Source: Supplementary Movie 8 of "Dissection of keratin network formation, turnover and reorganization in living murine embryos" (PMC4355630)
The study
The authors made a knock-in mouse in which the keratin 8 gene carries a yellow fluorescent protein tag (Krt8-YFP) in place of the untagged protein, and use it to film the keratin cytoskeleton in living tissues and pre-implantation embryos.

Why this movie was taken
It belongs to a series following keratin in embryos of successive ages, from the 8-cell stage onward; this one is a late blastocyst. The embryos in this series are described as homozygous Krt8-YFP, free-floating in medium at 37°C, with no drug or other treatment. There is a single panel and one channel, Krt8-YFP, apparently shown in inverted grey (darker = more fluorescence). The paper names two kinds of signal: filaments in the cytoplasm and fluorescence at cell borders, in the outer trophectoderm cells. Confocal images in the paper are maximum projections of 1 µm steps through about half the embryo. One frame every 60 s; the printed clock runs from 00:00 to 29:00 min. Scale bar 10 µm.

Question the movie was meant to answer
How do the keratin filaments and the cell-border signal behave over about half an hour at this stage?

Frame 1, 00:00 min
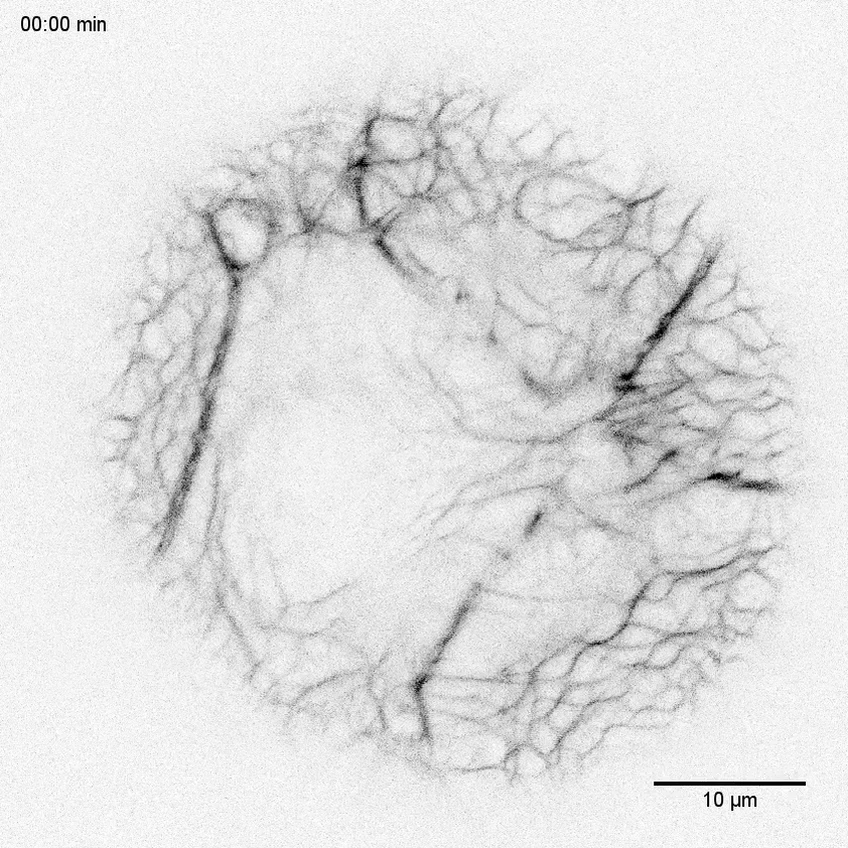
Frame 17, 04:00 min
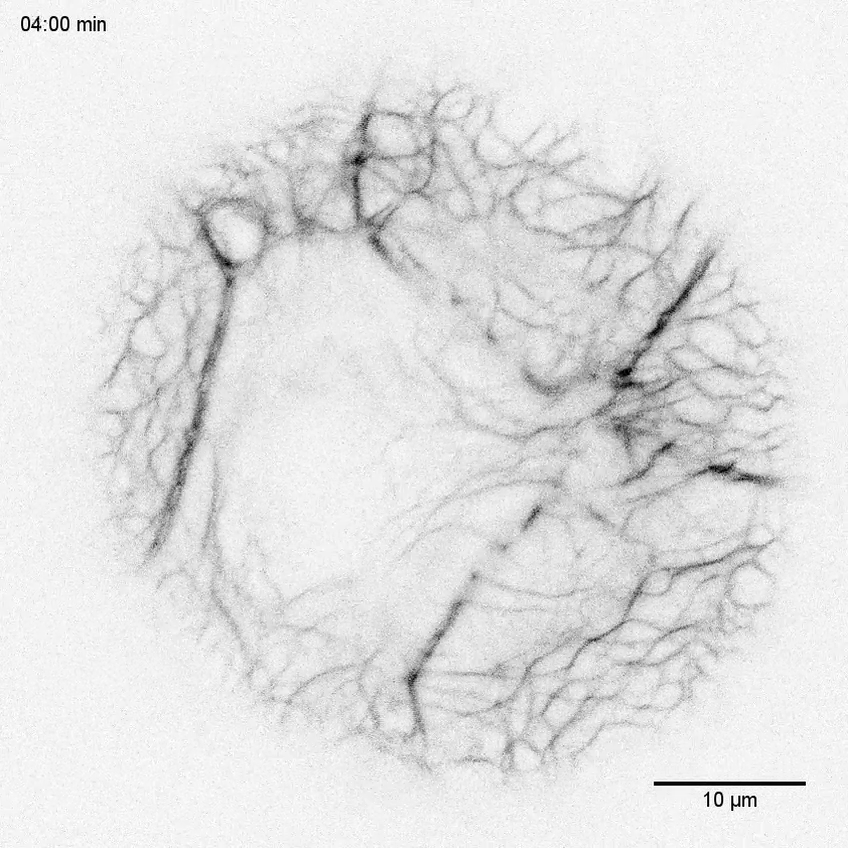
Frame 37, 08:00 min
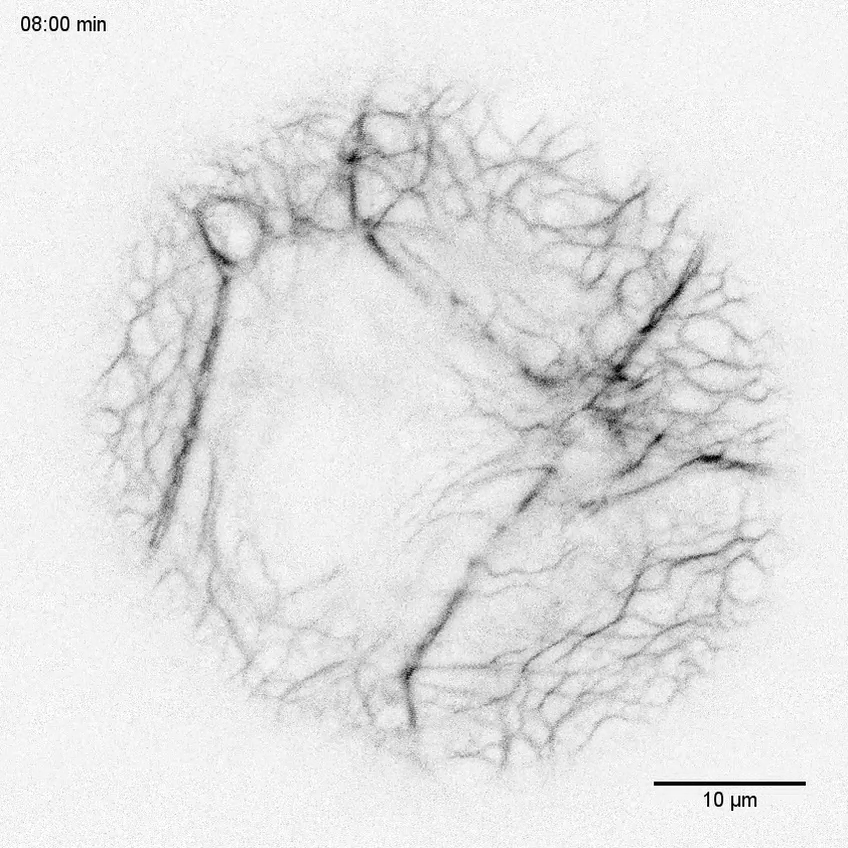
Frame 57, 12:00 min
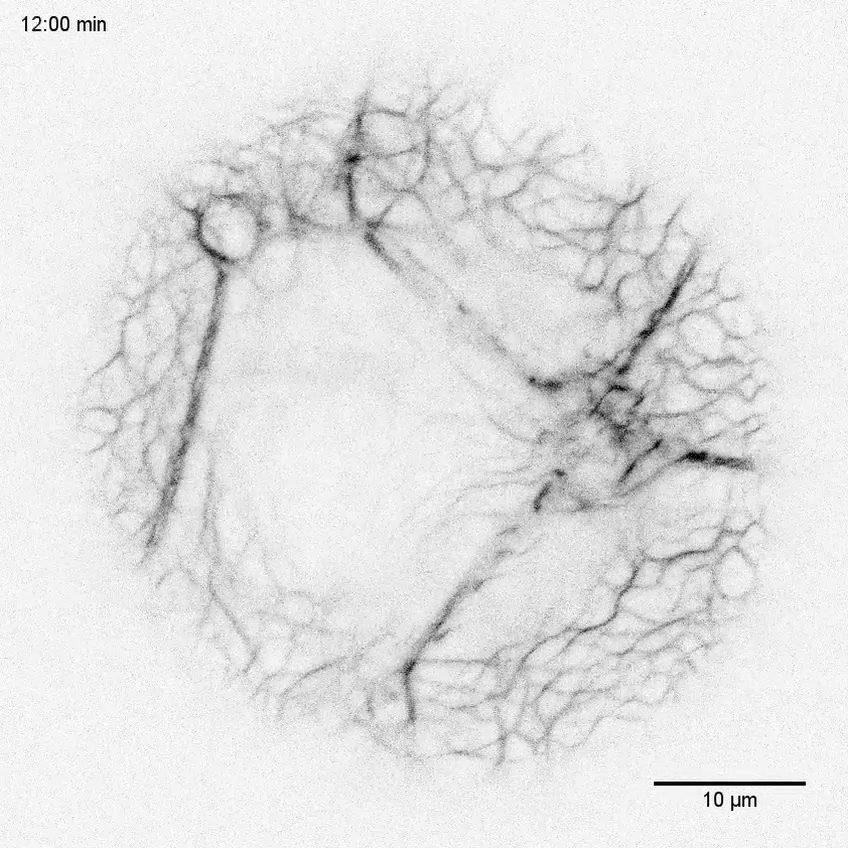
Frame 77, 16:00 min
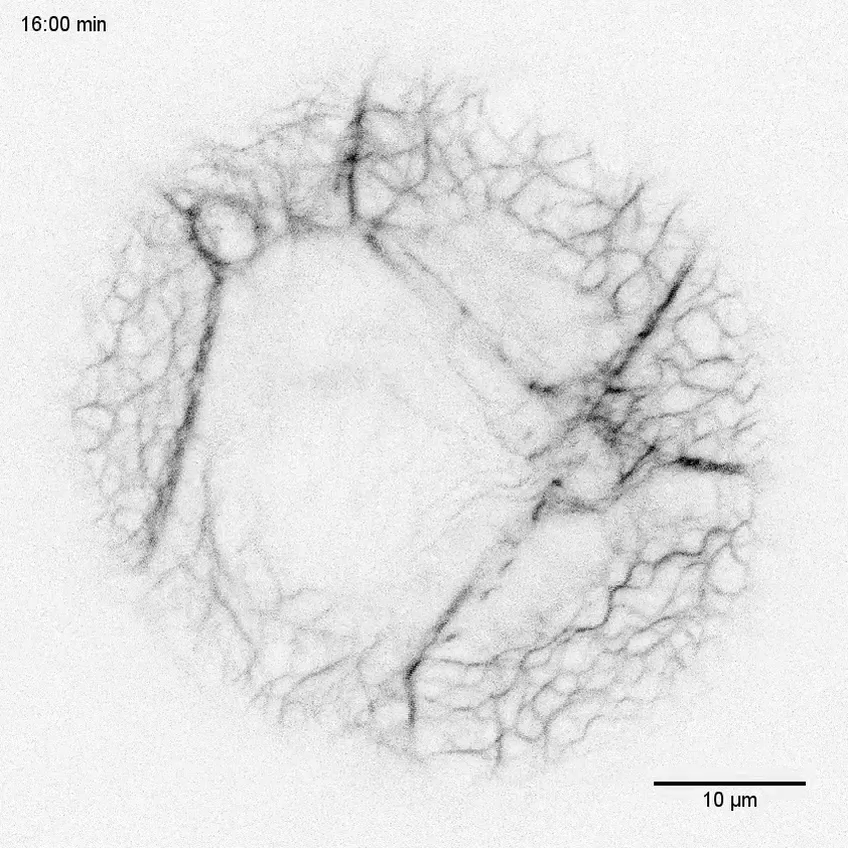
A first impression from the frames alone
A persistent keratin ring sits at an apparent multicellular vertex. Seen: a thick closed ring is visible for all 29 min, continuous with the long border and with strands toward the short upper border. It lengthens from about 4.5 × 3.9 to 5.3 × 3.6 µm, and a dense spur becomes clearer at its outer pole from about 13 min. The ring is far thicker than ordinary mesh openings. Inference: besides a mesh opening or cage, it could be the small exposed face of a cell entering or leaving the sheet, a rosette-like junction, or a contact around an attached body. The movie cannot distinguish these.

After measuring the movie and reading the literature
Keratin ring at a blastocyst cell corner
In one living mouse blastocyst, a closed keratin ring about 4 to 5 micrometres across sits at the end of a cell border and persists for half an hour; loops on borders in two of four other embryos suggest it could outline a very small exposed cell face, but this film cannot test that.

What cannot be tested comes first: this one-channel movie has no membrane, junction or DNA label and no z-stack, so what the ring encloses is unknown. Its presence is secure.

The trophectoderm, the first epithelium of the mouse embryo, shows keratin as bright lines at cell borders, where desmosomes sit, and as a finer mesh inside cells. In this late blastocyst a ring closes the end of a long border. It was traced in 30 of 30 time points, 4.5 x 3.9 um at the start and 5.1-5.3 x 3.6-3.75 um at the end. A flood test that assumes no ring finds it closed at 3 of 3 times, and at 3 of 3 times it has the most complete wall of 33-69 openings compared. Its mean brightness is close to that of the adjoining border. But the weakest tenth of the wall is only slightly above the brightest mesh, the far side has about half the contrast of the border side, and faint strands cross the interior. The spur is faint from the start, doubles in contrast at 13-18 min and later fades. The lengthening is small and partly explicable by a slight roll.

Loops on borders appear in 2 of 4 other embryos. Movie 4 has a ring of about 4-6 um at border-level colour, though it failed the flood test. Movie 6, continued in Movie 10, has a lens seen from about 1.5 h, closed by the flood test in 9 of 14 frames and 28-42 um2 at 2-5 h. It is larger than this ring and has a dotted wall, which this ring lacks. Sampled frames of Movies 7 and 9 have none.

The leading reading, about 50%, is a small exposed cell face outlined by its junctions. A mesh opening in one cell (27%) and a collar round a polar body or dead fragment (17%) remain open. Neither entry nor exit of a cell can be claimed.

The source paper prints the ring in Fig 5h-h'' unmarked and describes only overall stability. The nearest opened papers describe outer cells constricting their exposed faces in blastocysts and keratin gathering at border desmosomes in these mice. What remains new, in passages of four opened papers and eight searches, is only the closed keratin outline at a trophectoderm vertex. It is a modest case that needs junction, membrane and DNA labels in z-stacks.

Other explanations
1. Large opening or cage in one cell's cytoplasmic mesh beside a vertex, perhaps round a vacuole: about 27%. For: far wall at bright-mesh level and merging with strands; openings of about 11-13 um2 exist near the upper short border. Against: those are less well walled.

2. Collar round an attached or engulfed body (polar body, apoptotic fragment, debris): about 17%. For: round outline, dim interior, persistence. Against: nothing specific; no transmitted light or DNA channel for this movie, so it is untested.

3. Residual contact after division: about 3%. Against: no division seen; 4-5 um is large for a midbody (established knowledge).

4. Projection overlap of two borders: about 3%. Against: shape holds through 3 um of drift; no z-data to test it.

Entering, leaving or stable cannot be told: area changes by about 8%.

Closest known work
Four papers opened.

PMC4355630 (source): same movie; network and border stability; no ring mentioned.

PMC13641924 (opened, passages), nearest for the biology: live mouse blastocysts; outer cells, control clones included, internalise by asymmetric division or apical-domain constriction. Same: small or shrinking exposed faces. Differs: no keratin ring in the passages read.

PMC7010626 (opened, passages), nearest for the keratin: same Krt8-YFP embryos, keratin at border desmosomes of trophectoderm, pearls on a string; rim-and-spokes arrangement (shown in cultured keratinocytes). Differs: no small closed ring at a vertex in the passages read.

PMC9751397 (opened, passages): Krt8-YFP late blastocyst to gastrulation; rosettes in visceral endoderm, not trophectoderm.

PMC10247533 (title and opening only): rosettes inserting radially in mouse axial mesoderm.

Left as new: only the closed keratin outline at a trophectoderm vertex, in one movie, with loops in two more embryos.

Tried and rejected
Lengthening as evidence of a cell entering or leaving: rejected, since area changes by about 8% and a slight roll may give part of it. Flood area is a lower bound (8.2-8.6 um2 for this ring against 14-15 traced), so it was used only for closure and for the Movie 6 lens. Flooding returned no basin for the Movie 4 ring (1 of 1) and for 5 of 14 Movie 6 frames: 0, 0.5, 1.0, 1.5 and 6 h. A loop is visible by eye at 1.5 and 6 h, so a miss does not show absence, and the 1.5 h opening time is by eye only. The ring-like cytoplasmic blob in Movie 6/10 (Fig 7d) lies off the borders and was not counted. The fate of the Movie 10 loop is unreadable through the neighbouring division.

